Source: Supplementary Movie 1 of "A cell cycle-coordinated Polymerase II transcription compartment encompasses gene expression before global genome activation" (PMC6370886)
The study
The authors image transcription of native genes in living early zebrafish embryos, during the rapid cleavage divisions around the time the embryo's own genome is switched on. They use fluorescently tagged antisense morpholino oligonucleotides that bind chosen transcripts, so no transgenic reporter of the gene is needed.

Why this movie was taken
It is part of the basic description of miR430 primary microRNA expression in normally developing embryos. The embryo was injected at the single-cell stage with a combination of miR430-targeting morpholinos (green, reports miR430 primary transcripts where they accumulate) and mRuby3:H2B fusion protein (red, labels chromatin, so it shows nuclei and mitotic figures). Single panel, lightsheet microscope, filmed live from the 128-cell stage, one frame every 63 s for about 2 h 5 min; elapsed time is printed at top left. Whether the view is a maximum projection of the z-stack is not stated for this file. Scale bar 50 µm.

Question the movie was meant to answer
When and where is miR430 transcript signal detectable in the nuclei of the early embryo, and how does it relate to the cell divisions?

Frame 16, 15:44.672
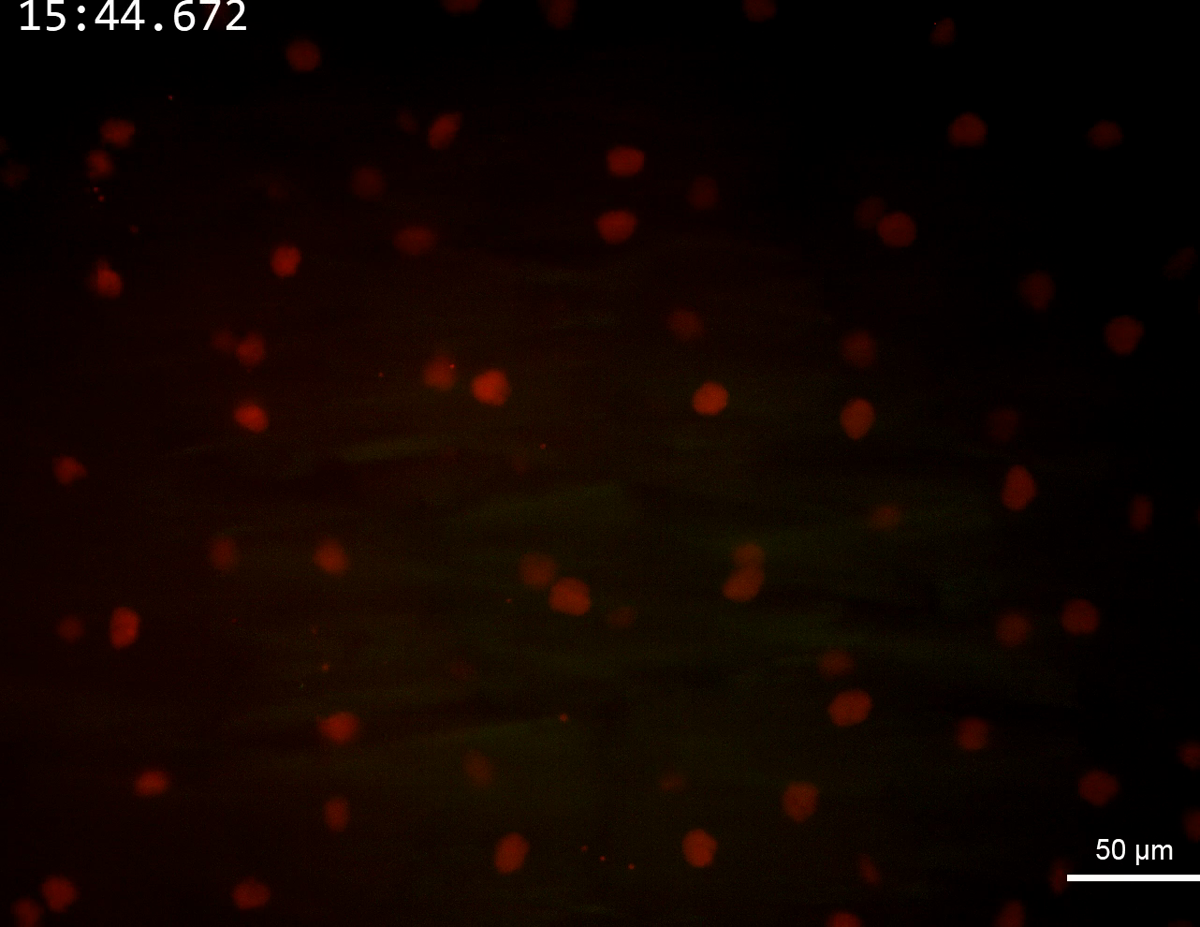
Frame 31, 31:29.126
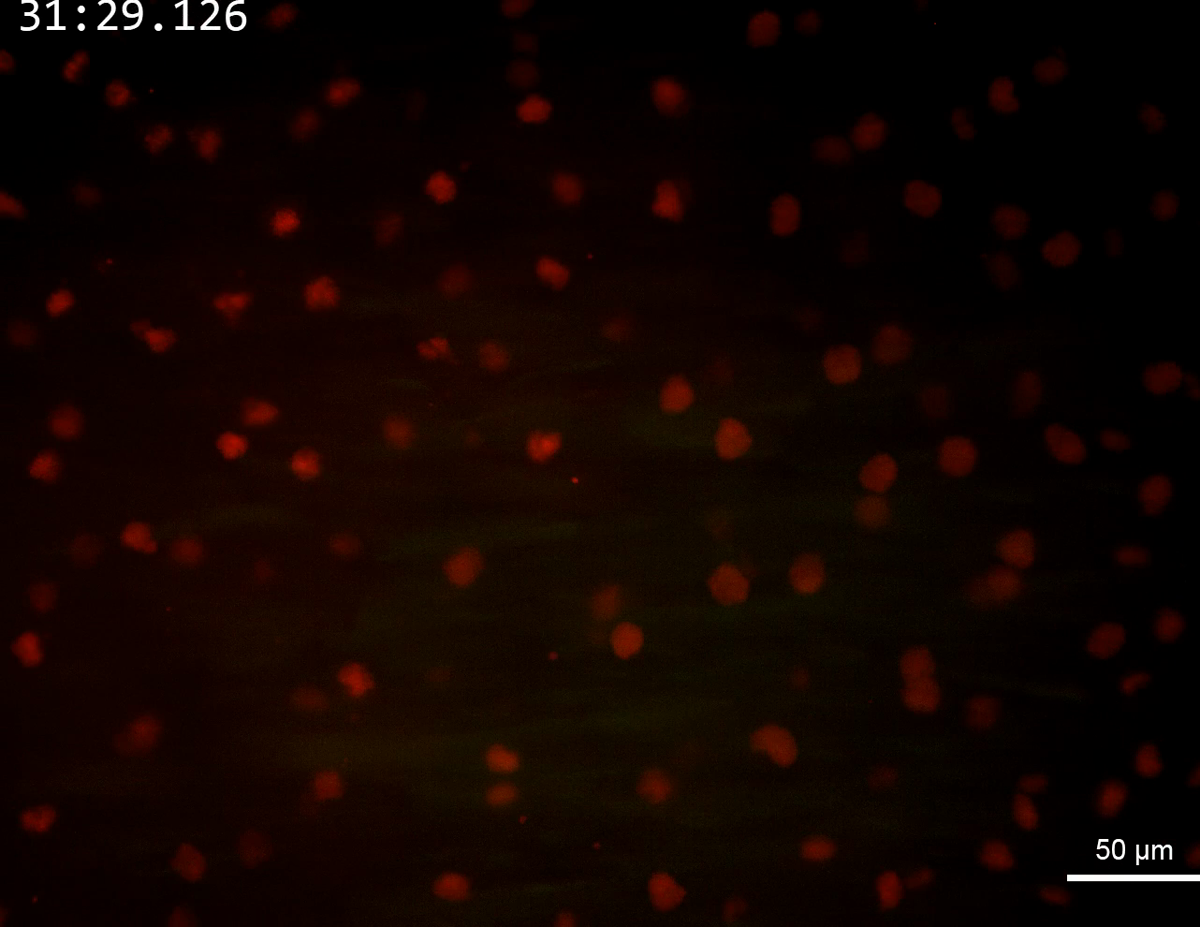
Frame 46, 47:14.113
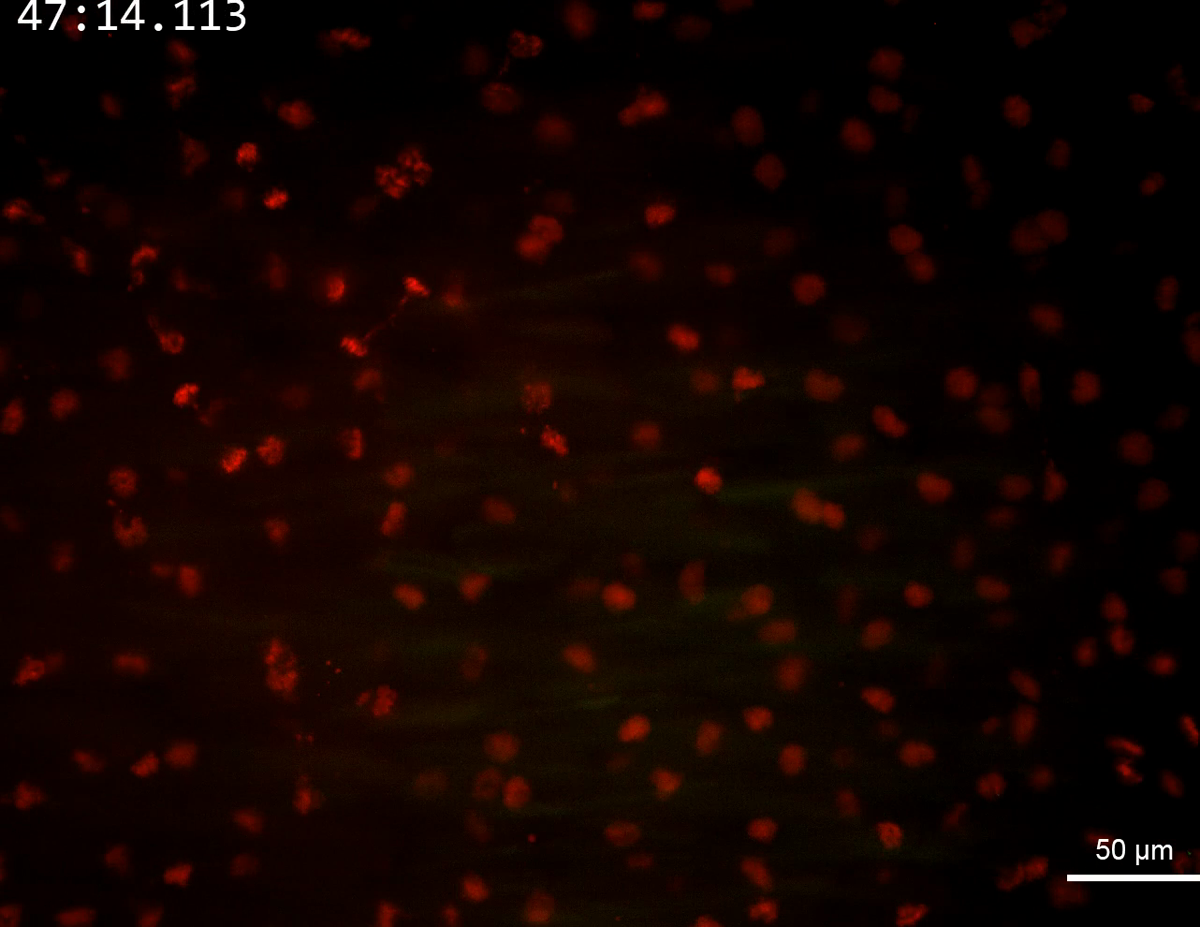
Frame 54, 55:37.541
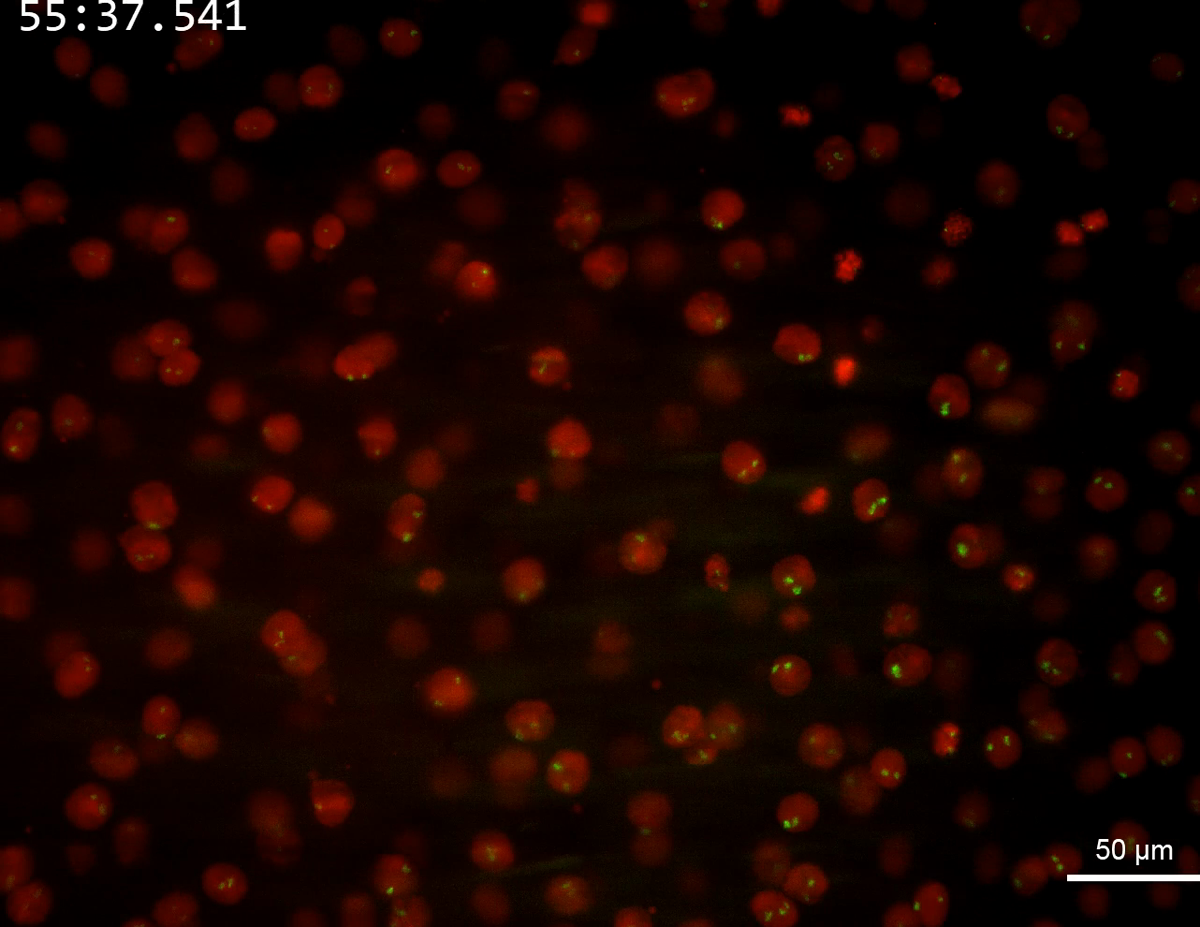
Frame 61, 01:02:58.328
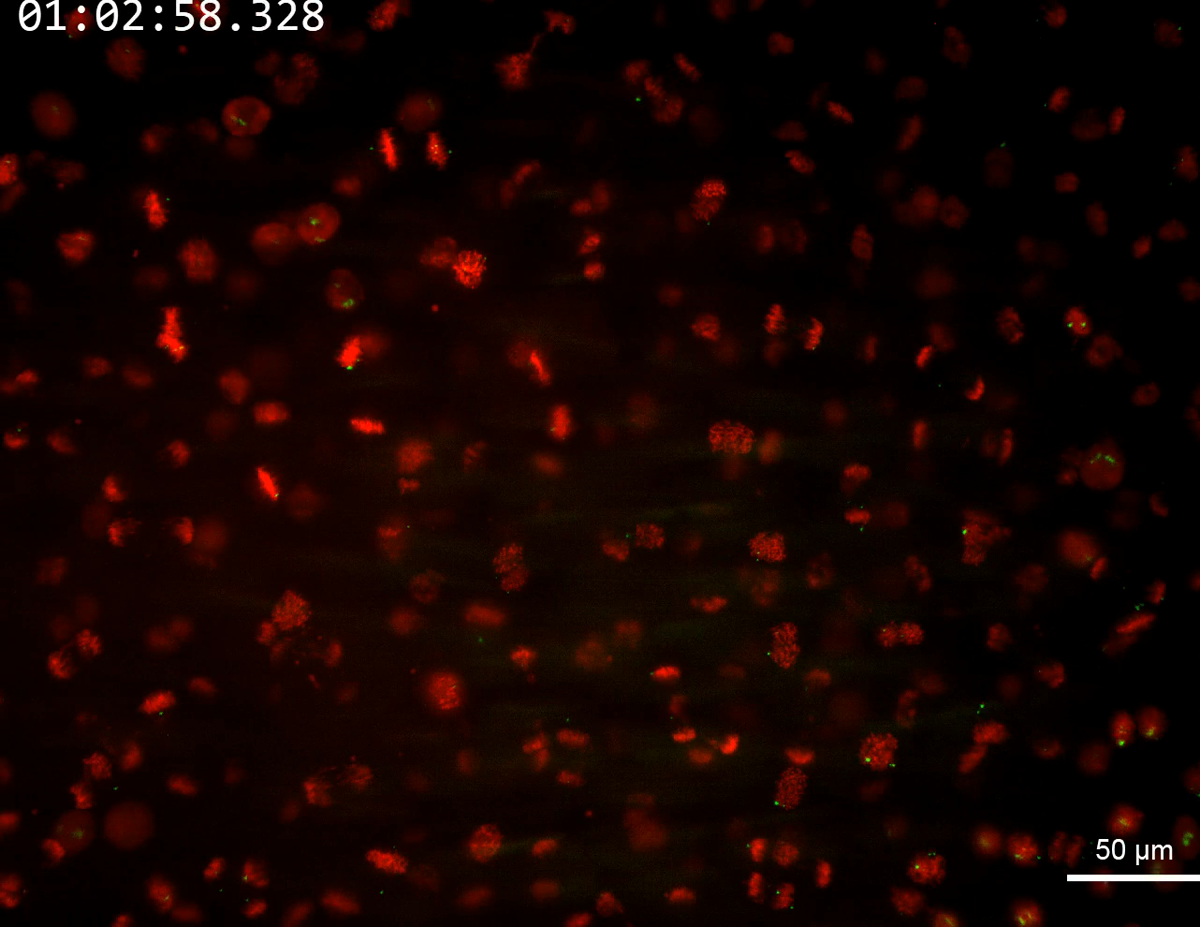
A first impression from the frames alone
The delay from chromosome separation to first miR430 focus stays near 7 to 10 minutes while the active window after onset grows several-fold. Seen, from the timings in the notes: leading cells separate chromosomes around 9:27, about 26, about 42, 1:00 to 1:02 and (mid-field) about 1:23 to 1:26. Foci first appear or become common around 19, 33:35, 49:20, 1:08 to 1:11 and 1:31. The delay barely changes while the cycle goes from about 16 to 28 minutes. The time from onset to widespread shutdown grows from about 4 minutes to about 20. Inference: nuclear rebuilding may set a fixed licensing delay, so lengthening is added after miR430 is already on. The notes say longer interphases give more time, but not that onset is conserved.

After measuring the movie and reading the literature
Gene signal return is not delayed in longer cycles
In one early zebrafish embryo, nuclei that showed miR430 signal (160 of 177 tracked) took a median 8 to 10 minutes after division to show it, and this wait did not grow as cycles lengthened, so the added time went to the period after onset.

What is missing comes first. Single-nucleus timing was possible in one embryo only, nothing in the movie marks nuclear import or replication, and nuclei that never lit up were not treated by survival analysis. The claim is therefore that the wait does not lengthen, not that it is constant.

Early zebrafish cells divide quickly and each cycle is longer than the last. The first reader proposed from still frames that miR430 foci return after a fixed wait while only the time afterwards grows. To avoid comparing different cells across a dividing wave, I tracked single nuclei from telophase. Of 177 tracked nuclei in four successive cycles, 160 showed a focus. Their median wait was 9.5, 8.4, 8.4 and 8.4 min, while time to condensation grew from 13.6 to 24.2 min. Onset-to-condensation grew about threefold, less than the reader stated. Strips by eye and untracked regional curves agree.

Foci brighten with each cycle, so a fixed threshold could hide a lengthening wait. Half-maximum, extrapolation and brightness-matched nuclei give no sign of one. Slower nuclei do not start later in the last three cycles.

Several results argue against strict constancy. In the first tracked cycle slower nuclei did start later (13 nuclei). Six of 20 nuclei there, 6 of 38 and 5 of 56 in the next two, and none of 63 in the last had no focus. Counting them as late would put the early median near 11 min, so the wait may shorten as embryos age. In the last cycle signal often fades before condensation. The paper's example lineages show waits of roughly 6 to 15 min at the 512-cell stage.

The source already holds much of this. Fig. 4d plots the wait in 38 nuclei, about 9.7, 9.3 and 8.9 min by my reading, and the text calls it a 'varying delay'. Signal lengthening with S-phase is its stated result, and Chk1 overexpression lengthens cycle and signal together. In Drosophila, hunchback spots can appear from about 150 s after mitosis at each cycle, explained by decondensation, import and detection; polymerase clustering after mitosis needs replication.

So a modest fish example of a known pattern remains. Its cause is untested: rebuilding the nucleus, replicating the locus and accumulating visible transcript are all open. Only a fixed absolute nuclear size looks unlikely, since projected area at onset roughly halves. The deciding test is a more sensitive reporter with import and replication markers in several embryos, with Chk1 raised and lowered.

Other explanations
1. Delay shortens with stage, as more nuclei become competent earlier, and looks constant because silent early nuclei are left out. For: censoring, drifts in means and extrapolation, Fig. 4d drift 9.7 to 8.9 min. Against: medians of expressing nuclei equal in the last three cycles, where nearly all express. 55%.
2. Detection floor: the wait is build-up of transcript and morpholino. For: some must be, and the authors say the lowest activity may be missed. Against it as sole cause: median peak brightness rises 2.7-fold with little change in wait. Contributes 70%, sole cause 15%.
3. Delay proportional to the cycle. Against: fraction falls 0.67 to 0.35. For: slope 0.5 in 13 nuclei of the first tracked cycle, which truncation could also give. 5%.
4. Replication of the locus triggers transcription, as in Drosophila. Compatible, untestable here. 30%.
5. Tracking selection: only cleanly growing nuclei were kept and 14 of 63 in the last cycle lacked condensation. Against: untracked region curves and strips agree. 10%.
The rivals overlap, so the figures do not add to 100.

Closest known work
Nearest: PMC6370886 (source, opened) plots the wait at 64-256 cells and reports signal lengthening. Left as new: saying that the average wait does not lengthen, and measuring it over four cycles of this movie up to an interphase of about 24 min, with brightness controls.
PMC6221364 (opened): Drosophila hunchback, nuclear cycles 11-13; 'At each cycle, spots can appear as early as ~150 s after mitosis', ascribed to decondensation, factor import and detection. Same principle and reading; other species, gene and absolute time.
PMC9667882 (opened): Drosophila polymerase clusters about 2 min after mitosis, dependent on replication; a candidate mechanism.
PMC6803375 (opened): zebrafish H3K27ac foci precede polymerase Ser2ph in interphase; no conserved delay in the passages read.
PMC11021188 (opened): zebrafish miR430 bodies with MOVIE over whole cycles; no such claim in the passages read, its extended data not viewed.
PMC12754778 and PMC7608951: abstracts only.

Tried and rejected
A check gave no output and was replaced by a check. Mother-daughter split detection found only 29 events and was dropped. Automated timing failed in the earliest cycle (1 of 6 nuclei with onset). Foci counts in movies 3 and 6 gave no delay without chromatin. Movie 2 nuclei were too small for single-nucleus timing. No repeated frames appeared in the difference check. A proper survival analysis of nuclei without foci was not run; the censored medians are estimates from quartiles. The first version of this report claimed a confirmed, fairly constant delay; that is narrowed to 'does not lengthen'.

